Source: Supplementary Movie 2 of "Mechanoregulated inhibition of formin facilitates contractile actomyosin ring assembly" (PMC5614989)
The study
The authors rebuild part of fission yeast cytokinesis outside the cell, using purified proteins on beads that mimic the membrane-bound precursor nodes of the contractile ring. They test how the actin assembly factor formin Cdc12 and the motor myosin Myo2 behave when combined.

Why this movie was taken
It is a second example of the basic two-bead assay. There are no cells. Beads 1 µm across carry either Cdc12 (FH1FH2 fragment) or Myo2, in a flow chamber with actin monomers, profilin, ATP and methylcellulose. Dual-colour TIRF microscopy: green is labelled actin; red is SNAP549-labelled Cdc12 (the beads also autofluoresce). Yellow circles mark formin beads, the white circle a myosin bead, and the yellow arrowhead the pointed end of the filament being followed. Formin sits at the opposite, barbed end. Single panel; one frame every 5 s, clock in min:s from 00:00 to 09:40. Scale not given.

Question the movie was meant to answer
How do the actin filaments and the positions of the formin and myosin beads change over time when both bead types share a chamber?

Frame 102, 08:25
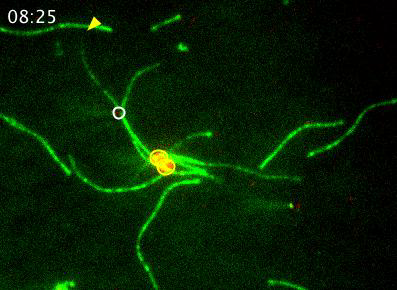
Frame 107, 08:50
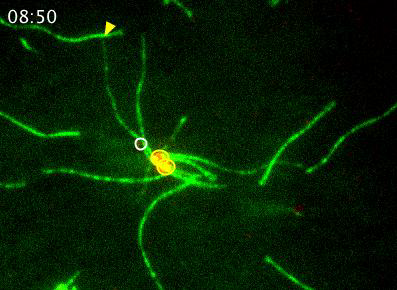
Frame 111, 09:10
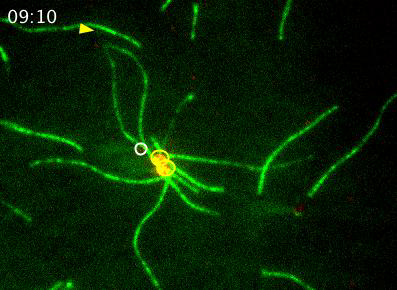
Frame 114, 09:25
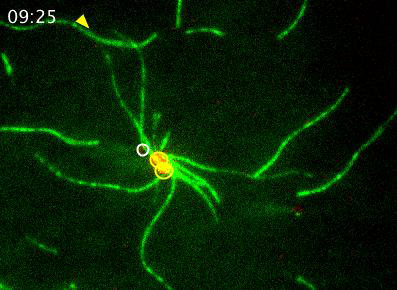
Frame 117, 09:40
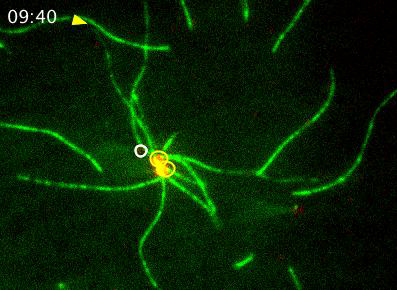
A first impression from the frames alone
The second captured filament seems to grow faster after capture, opposite to the first. By eye, this filament gains roughly a third in length between 06:40 and 08:25 (105 s). It then gains about 40% or more between 08:25 and 09:40 (75 s), after Myo2 probably caught it, and ends at the edge of view. That is about twice its earlier rate, while its neighbour under the same motor shows no gain. One motor bead may load its two tracks unequally, with the first bearing the force and the second being carried slack. Other formins working with profilin can speed up under tension, but Cdc12 is reported to slow. A tip rising into the TIRF layer could inflate the gain.

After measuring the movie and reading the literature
Second filament does not speed up at myosin
In the one filament examined, growth that seemed to double after a myosin bead reached it had in fact not sped up; the extra length is at its far, dim tip in the last two frames.

Tests that could not be run come first: the movie gives no force, does not show whether Myo2 grips the second filament, and stops at frame 117; none of three other movies offered a comparable filament. The result rests on one filament.

Formin Cdc12 holds the growing end of each filament at the bead, so new actin enters there and fixed bright speckles are carried outwards. Their speed gives growth without needing the far tip. The first reader judged whole length and saw about twice the rate once Myo2 arrived.

The lengths are close to those reported: 83.5 to 118.2 px over frames 81-102, then 163.3 px at frame 117. But up to frame 115 the later rate is 0.325 px/s, against 0.33 before; only the last two frames raise it. From frame 109 the tip lies along a bright free filament; at 116-117 a faint stretch appears above it and runs out of view.

Speckles keep their distance to the tip until frame 108 and move away from the formin. Their speed is 0.362 px/s before and 0.339 after contact, ratio 0.97 with interval 0.88-1.07. Ten of 11 analysis settings give 0.91-1.00 and one failed; an injected doubling was recovered as 1.90. A doubling at the formin is therefore excluded for this filament. Against this, raw length slopes after capture are higher but uncertain (0.437 +- 0.080).

The same method sees the known inhibition in the first filament, 0.308 to 0.175 px/s, in the direction of the authors' 11.4 to 4.4 subs/s. That neighbour was still growing late, at 0.238 px/s, so 'no gain' is wrong.

The second filament did speed up, from 0.22 to 0.35 px/s near frame 83, about 18 frames before Myo2 came close. Two uncaptured filaments on the bead pair also differ: one grows at 0.40 px/s, the other stops for about two minutes and resumes. The authors cite inherent variance too.

What remains is that contact did not slow this filament. It may be bundled to the first, since they were joined before Myo2 arrived, or gripped under little load beside the formin beads. Both are inference. The paper never plots this filament but already shows a few uninhibited Cdc12 events, so this is a hint and not a finding.

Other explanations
1. True acceleration of Cdc12 at contact: would need faster speckles after frames 101-104; ratio 0.97, and a simulated doubling is detected. About 3%.
2. Spontaneous rate changes between filaments of one bead pair account for the earlier rise near frame 83: of 2 uncaptured filaments measured, the left grows at 0.40 +- 0.03 px/s (81-117) and the right stays at 105-107 px for frames 52-76, then grows at 0.29 +- 0.02 (tip lengths only; the right tip is dim). About 75%; compatible with the best explanation.
3. Filament 2 is bundled with filament 1, not gripped by Myo2: they are joined near the formin from about frames 84-90, before Myo2 arrives, and again beyond Myo2 at 114-117. For why it did not slow. About 40%, untested.
4. It is gripped but bears little load, as Myo2 is nearly stationary beside the formin beads from frame 107. About 35%; force not measured.
5. End-to-end joining or overlap with another dim filament in frames 116-117. About 10%.

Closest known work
Nearest: PMC5614989 (source, opened): same assay, shows Cdc12 slowing under Myo2 pulling, with a few uninhibited events; does not follow a second filament at the same Myo2 bead, which is all that is left as new, and here it is one filament with engagement unproven. PMC5698482 (opened at passages): mDia1 without profilin speeds up under 0.5-10 pN; no such speed-up here. PMC6056239 (opened at passages): reviews force slowing Cdc12 and speeding mDia1. PMC5969902 (opened at passages): profilin and tension on mDia1/mDia2 processivity. Six searches (open PMC only) found no paper on one motor bead loading two formin filaments unequally; five are cited because these five calls are all the searches made.

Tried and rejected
Tip-length fits after frame 104: tip hidden, then cut by the edge. Late-only speckle fit from 102 (0.271 px/s): 9.7 px slip between 102 and 103, a wrong match; joint and 104-117 fits agree at 0.339. Correlation threshold 0.7: post-rate -0.016 px/s, fit failed. Filament 1 paths at 109, 110, 112, 113, 117 jumped to filament 2 and were redone. Filament 1 search speckles slip 30 px between 45 and 50, so only 66-84 is used. A check Myo2 centres are wrong in several frames; only those agreeing with a check are used. No repeated or spliced frames: frame differences even after the first. Not possible: force or grip on filament 2, frames after 117, a second filament in another movie. No pixel size measured.

